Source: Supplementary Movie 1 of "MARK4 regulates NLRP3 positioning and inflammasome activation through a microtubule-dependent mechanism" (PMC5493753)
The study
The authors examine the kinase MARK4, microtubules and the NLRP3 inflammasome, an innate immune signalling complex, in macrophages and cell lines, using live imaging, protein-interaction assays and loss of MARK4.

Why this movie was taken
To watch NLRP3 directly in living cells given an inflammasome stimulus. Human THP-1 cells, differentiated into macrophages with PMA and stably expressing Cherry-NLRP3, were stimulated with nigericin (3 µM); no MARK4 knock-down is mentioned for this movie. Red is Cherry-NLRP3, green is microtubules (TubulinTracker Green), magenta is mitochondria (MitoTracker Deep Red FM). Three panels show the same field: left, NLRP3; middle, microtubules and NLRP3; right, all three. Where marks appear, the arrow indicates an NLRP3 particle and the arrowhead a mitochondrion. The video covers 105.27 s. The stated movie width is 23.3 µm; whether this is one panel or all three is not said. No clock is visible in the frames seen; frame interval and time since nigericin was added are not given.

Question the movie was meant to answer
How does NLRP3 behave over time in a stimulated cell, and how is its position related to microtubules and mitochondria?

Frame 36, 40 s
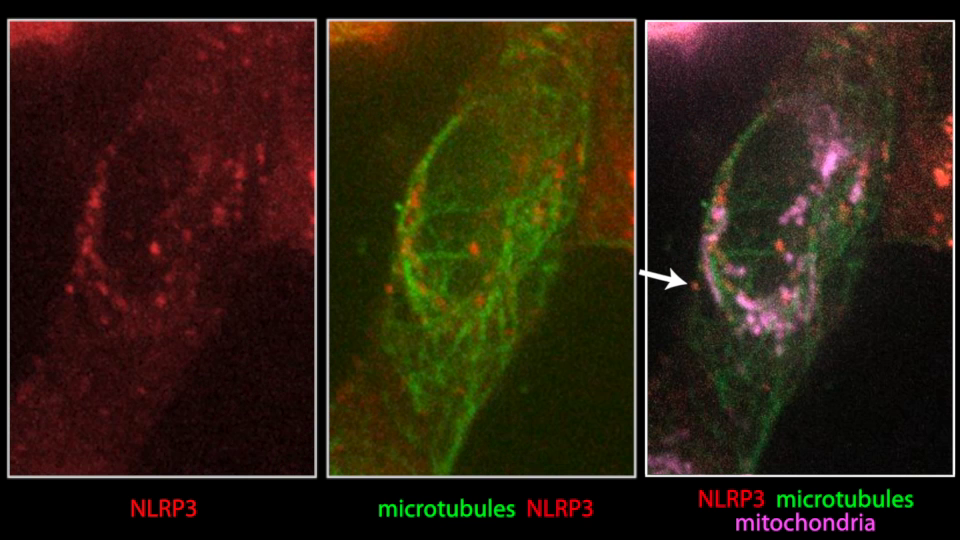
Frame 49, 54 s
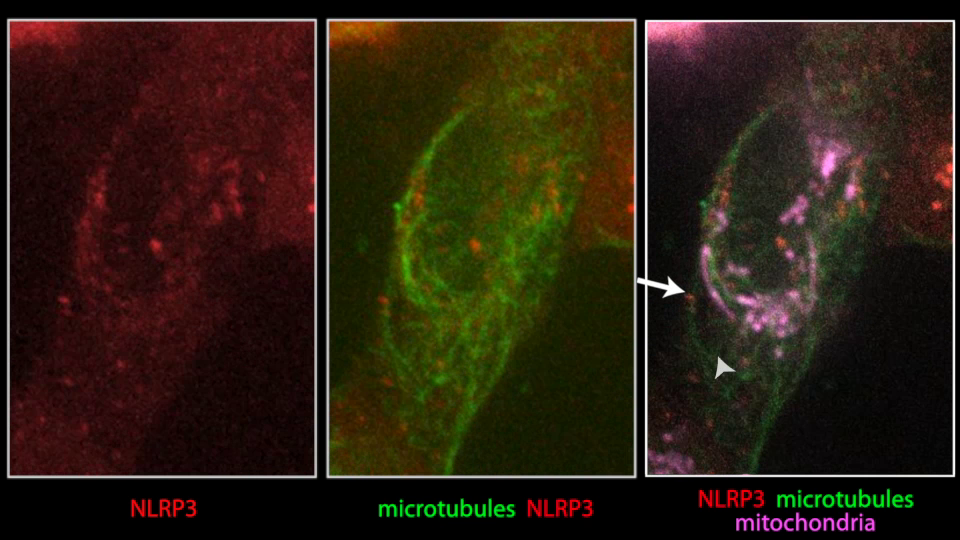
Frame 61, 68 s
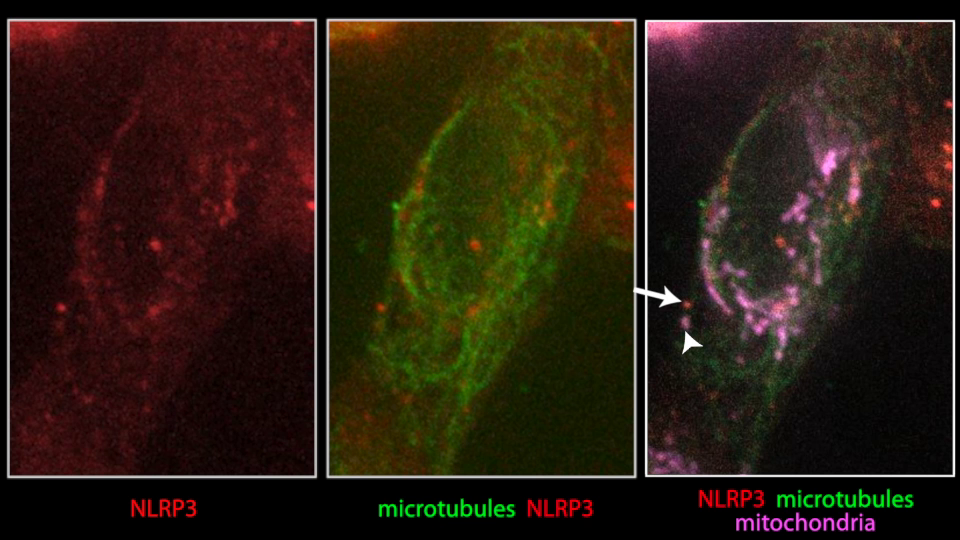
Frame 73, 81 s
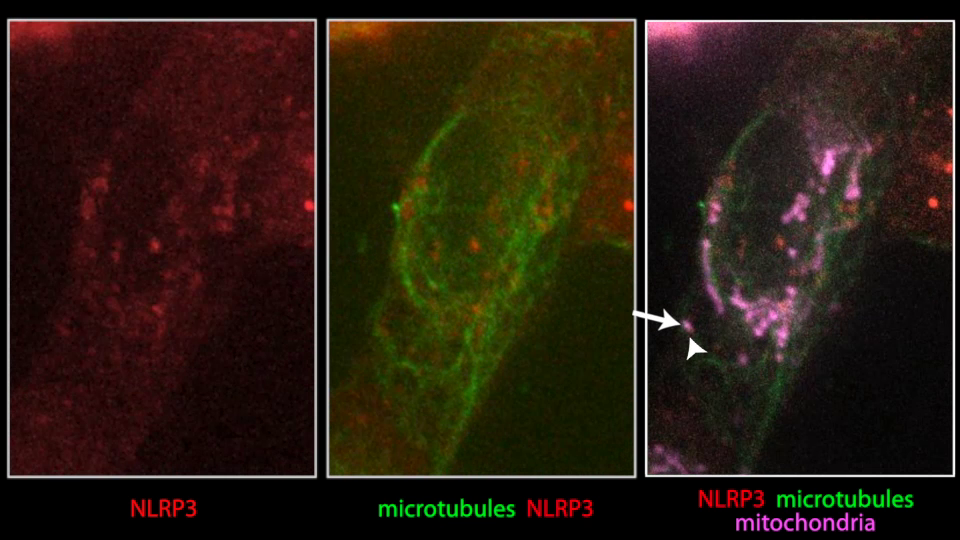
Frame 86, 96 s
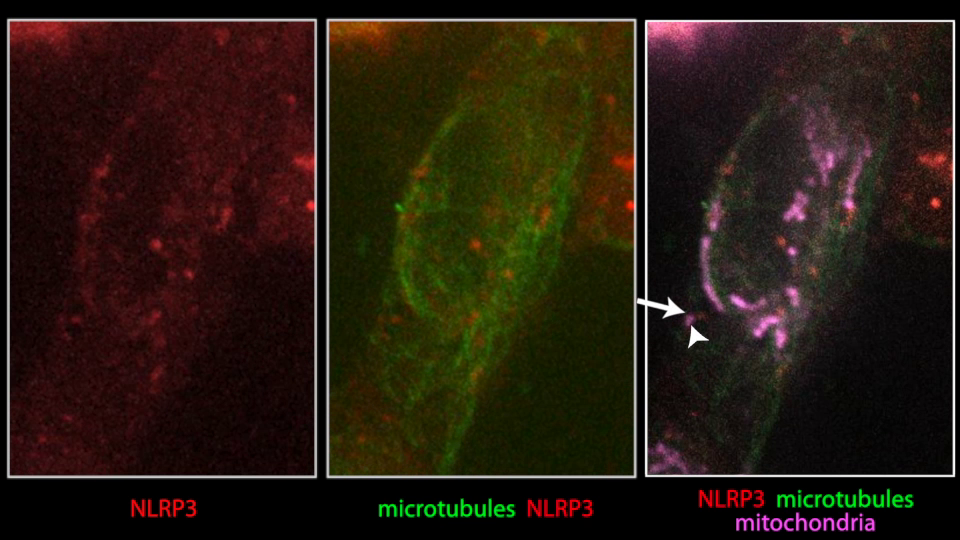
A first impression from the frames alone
An unmarked bright NLRP3 particle in the neighbouring cell travels farther than the arrowed one, then parks. Seen: a compact, very bright Cherry-NLRP3 spot sits at the lower edge of the neighbouring cell until about 33 s. It moves up between about 35 and 60 s, most clearly at 38-44 s, to beside a larger irregular NLRP3 aggregate. A compact bright spot then stays almost fixed from about 68 to 105 s. By eye the path is a few micrometres if the stated width is one panel. The notes followed only the central cell. Inference: this may be the longest NLRP3 run in the field, a move-then-arrest pattern expected if a cluster is delivered to a collecting site. No resolved microtubule is visible there, so the track is unknown. The link across frames is by eye, and several bright spots are present.

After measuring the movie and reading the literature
Apparent long NLRP3 run mixes several spots
The bright spot said to cross the neighbouring cell and park is probably several NLRP3 spots read as one, because a spot just as bright as the one at the cell's lower edge can still be seen there, sliding out of the picture, while other spots are already near the parking place.

No test available here can show why this spot moved or stopped: there is no drug treatment, depth information or centrosome marker for this cell, and this is one event in one cell. The check is whether one particle made the trip.

The first reader described a very bright NLRP3 spot that leaves the lower edge of the neighbouring cell, travels farther than the marked particle, and parks beside an aggregate. The start and end are real: a compact spot on the rim at 20-34 s and a nearly motionless one higher up from about 71 s. The trip is the weak part. At 37-43 s, when the spot should be moving inward, an equally bright spot is still on the rim and slides to the field edge. Other spots are already further in, and the nearest candidate is about half as bright. One particle would have had to fall to 0.56 of its brightness in one exposure; none of 43 steps in four clearer series did so, though one of six in the ambiguous inner series did.

The linking evidence is mixed. Ten of 16 settings keep the two tracks apart and six join them, including three of four that use position alone. A dimmer spot was near the parking place earlier, but it almost vanishes at 37 s, so I cannot call it the same particle. I put a by-eye join at about 70% and one true run at about 25%. Cell movement is excluded: the rim stays within 5 pixels in all 38 exposures.

The distance claim is also weak. The stitched path is 2.7-3.3 um net; the marked particle covers about 3.4 um over its whole track. Over 34-105 s alone, the stitched path is slightly longer, 2.7 against 2.3 um. The authors report a mean run of 2.4 um, a maximum of 12.7 um, and pauses. Such a run would be ordinary.

The parking spot brightens while the cell bleaches. It is already bright at 57-60 s, before the aggregate fades, which argues against one simple focus shift. Joining of two spots is possible but unproven. By eye, one similar meeting followed by near-rest occurs in the MARK4 knock-down cell of Movie 2. The supposed collector fades, so delivery to it is unsupported.

The paper's only figure of this movie crops to the marked particle. Nearest work is the source paper itself, then live THP-1 imaging of NLRP3 reaching the centrosome region. Nothing firm is left as new.

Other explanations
1. One particle really moved from rim to parking place (about 25%). For: the joining settings, the inward series e13-e15. Against: brightness, rim spot still present. Even then about 2.7-3.3 um, an ordinary length.
2. Whole-cell movement or drift (under 2%): rim fixed at y 244-249 in 38 of 38 exposures.
3. Focus change as the cause of the later brightening (compatible with the main explanation, not decided). For: the neighbouring aggregate fades. Against a single focus shift: the parked signal is already 169-171 at e20-e21, when the aggregate box is still 65; the aggregate falls to 48 at e24 and 24 at e27.
4. Delivery to a collecting site or MTOC (under 5%): no marker, and the supposed collector fades. Untested rather than excluded.

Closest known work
Nearest: PMC5493753 (source, opened): same cells, probe and stimulus, runs followed by stalls measured. Nothing is left as new except an unproven brightening in one cropped cell. PMC13226650 (opened by passages): live THP-1 NLRP3-mNG after nigericin, vesicular NLRP3 trafficked and collapsed at the MTOC by 25 min, specks tracked; differs in time scale and MTOC evidence. PMC9402428 (opened by passages): NLRP3 puncta on dispersed trans-Golgi; no run-and-park measurement in the passages read. PMC10850954 (opened by passages): HDAC6/aggresome transport to MTOC, context-dependent. Search lists in checks (titles and openings only) gave nothing closer.

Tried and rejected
Green content as identity tag (panel 2 G/R 0.26-0.29 for the rim spot at e8-e11, 0.03-0.07 parked): rejected, the rim itself is green. First rim-position measure: rejected, it caught the parked spot; replaced by the green-channel measure. Resident spot as a continuous track: not shown. Positive control: peak detection in panel 1 follows the arrowed particle over e9-e25, less surely later. Movie 2 tracker with 8 px gate would miss fast long runs, so its lack of long tracks is not evidence. Its 3 move-then-park candidates span about 1.2-2.0 um net; checked by eye, one is ambiguous.

